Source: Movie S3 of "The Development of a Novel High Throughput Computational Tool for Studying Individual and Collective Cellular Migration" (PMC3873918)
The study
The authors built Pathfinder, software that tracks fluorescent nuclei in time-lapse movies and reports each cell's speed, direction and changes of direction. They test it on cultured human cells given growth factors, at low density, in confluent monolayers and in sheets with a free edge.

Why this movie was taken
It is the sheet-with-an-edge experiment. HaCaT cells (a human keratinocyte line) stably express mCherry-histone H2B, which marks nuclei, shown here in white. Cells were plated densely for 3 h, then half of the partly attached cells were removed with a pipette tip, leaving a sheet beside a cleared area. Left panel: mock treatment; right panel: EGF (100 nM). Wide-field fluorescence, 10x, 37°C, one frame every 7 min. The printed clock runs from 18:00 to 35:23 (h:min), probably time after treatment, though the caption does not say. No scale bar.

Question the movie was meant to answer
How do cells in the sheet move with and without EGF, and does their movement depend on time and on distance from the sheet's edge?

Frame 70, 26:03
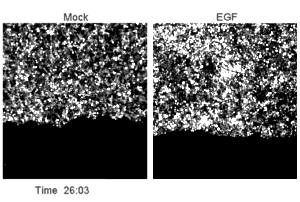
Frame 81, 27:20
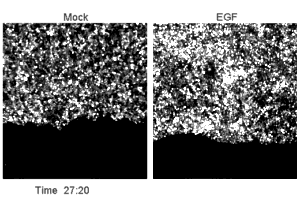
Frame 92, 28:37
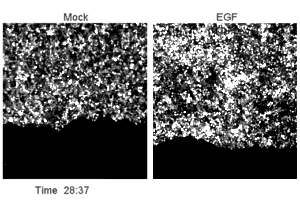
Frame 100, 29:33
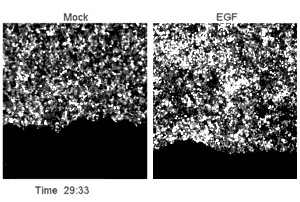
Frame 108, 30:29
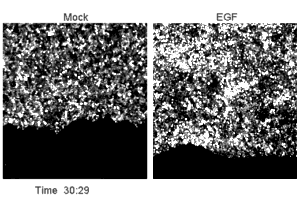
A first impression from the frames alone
Bay speeds up after the rows behind have crowded against it: possible compress-then-release. Seen: while the bay lags (about 26:00-29:33), deeper rows advance faster than its margin and a bright, packed ridge hugs the bay. From about 31:00 the bay outruns the centre and the ridge broadens into a patch elongated in the direction of advance. Inference: the lagging margin may store compression or crowding that later drives, or permits, its catch-up, unlike a purely curvature-driven mechanism, which should act as soon as the margin is concave. The order of events fits but does not prove cause, and brightness is saturated.

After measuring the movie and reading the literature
Stalled sheet border shortens, then rebounds
In one EGF-treated skin-cell sheet, a stretch of border slowed while cells behind kept coming and shortened the tissue there, then outran the rest of the border; most of the speed-up appeared at the border before it appeared behind, but one event cannot tell release of crowding from other causes.

The causal claim cannot be tested here. No force was measured, bay shape and rear density were not set by the experimenter, and nuclei are too small in this movie to count: a 20% compression control went undetected. What follows comes from one large event in one EGF-treated sheet.

The movement is real. The bay's margin fell to about 2.4 movie pixels per hour near 26:52 and rose to 6.7 by about 32:30, while the centre held 4.2 to 4.7. Tissue 20-40 pixels behind the slow bay kept moving at 3.8-3.9. Bands behind it shortened along the advance to 0.79-0.85, while the centre did not; synthetic controls support the method. The mock sheet has no such stall and rebound, and its border outpaced rows behind it in 24 of 28 samples. A weak second episode occurs on the right EGF border.

Crowding is less secure. Tissue spread sideways from the stalled bay, so area fell only 5-12% before overtaking, and the near strip shrank 7-14% elsewhere. Area was least during the rebound. The bright ridge existed from the start and brightened after the stall.

Timing cuts both ways. Scaled to its own amplitude, the speed-up reached half its size at the edge before 20 pixels' depth in 6 of 6 columns, and in-phase synthetic data gave no such delay. It swept along the border from the convex left flank into the bay. That favours a margin regaining its own drive. But recovery did not begin at the edge: in 0 of 6 columns was its minimum earliest, and rows 8-14 pixels behind turned 6-9 frames sooner in 3 of 6, which suits a push from the nearest rows. Compressed tissue freed at its front would also show edge-first half-rise. An earlier fixed-threshold timing test of mine failed its control and is withdrawn.

Concavity alone is insufficient, since a convex flank led the rebound. Shortening predicts later speed better than concavity in the 8 affected columns (0.74 vs 0.46) and worse in the other 13 (0.29 vs 0.73). The two are confounded.

The source paper shows tracks and direction alignment at 18-26 h, and nothing on border shape or compaction. Velocity and density waves travelling back from a free front are known in MDCK strips, as is faster advance of concave edges. This is a local instance of that kind, with cause open. Stencilled bays with traction measurement and resolved nuclei would decide it.

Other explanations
1. Compress-then-release, about 0.3. For: axial shortening precedes overtaking; depths 8-14 start to recover before the edge in 3 of 6 columns; across 21 overlapping columns shortening tracks later speed (Pearson 0.91, 0 of 20 circular shifts as high), and within the 8 affected columns 0.74 against 0.46 for concavity. Against: in the 13 other columns shortening does worse than concavity (0.29 vs 0.73); areal crowding before overtaking is slight and unspecific; top speed (frame 125) comes as axial length is restored, where a simple axial spring is spent. Area is least then, so a pressure version survives.
2. Concavity-driven advance (actin cable), about 0.2. For: concavity ranks with later speed as well as shortening does (Spearman 0.86 vs 0.83; they correlate 0.83); flow converges on the bay. Against as sole cause: the convex left flank (concavity -1 to -3 px) slowed to 2.9, rebounded to 6.0 and led the bay; speed kept rising as the bay flattened. One flank only.
3. Poor substrate or debris from the scrape causing the stall, about 0.05; untestable without brightfield.
4. Artefact of the kinematics, under 0.05: thresholds agree, PIV controls pass, and stage drift cannot make neighbouring columns differ. Brightness as packing IS unsafe.

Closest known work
Nearest: PMC5990758 (passages opened), Tlili 2018, MDCK strips: velocity waves arise at the front and travel backwards, density waves in opposite phase; model in which a front cell pulls its follower after a delay and is then freed to speed up. Same: slow-then-fast front, speed-up reaching the rear later. Differs: MDCK without division, repeated waves averaged along the front. Left as new here: one local, non-repeating episode in an EGF-treated HaCaT sheet, starting on a convex flank and sweeping into a bay.
PMC4510701 (passages opened), Ravasio 2015: concave edges advance faster, protruding ones wait. Differs: here the bay lags for hours first and a convex flank leads the rebound.
PMC4831833 (passages opened): edge speed depends on stencil shape; no stalled bay that rebounds in the passages read.
PMC9276766 (passages opened): density gradients move boundaries between colliding tissues, not free edges.
PMC13404738 (passages opened): growth-made compression pushes front cells in mouse epicardial gaps; global, not local.
PMC13290391 (passages opened): HB-EGF raises edge traction and bulk tension in HaCaT sheets.
PMC10482382 (passages opened): theory of actin cables at concave fronts.
PMC12527913: abstract only.

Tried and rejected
Fixed-threshold timing of acceleration: rejected, since the in-phase control gives a false front-to-rear order; half-rise used instead. Half-rise beyond depth 20: unreliable (amplitude 1-1.7 px/h; order 4 of 6 at depth 28). Cross-correlation lags of 3, 6-12, 9-21 frames at depths 8, 14, 20 agree in sign for all four groups, but speeds share a rising trend and depth 28 at the shoulder gave -21. Nuclear peak counts: fail the control. Brightness as density: saturated, and bright from frame 1. Threshold-40 edge: failed at right border and late centre. Column p values: not used. Deep rear surge before the rebound: not found. Absolute units: no usable scale, so speeds are movie pixels per hour.

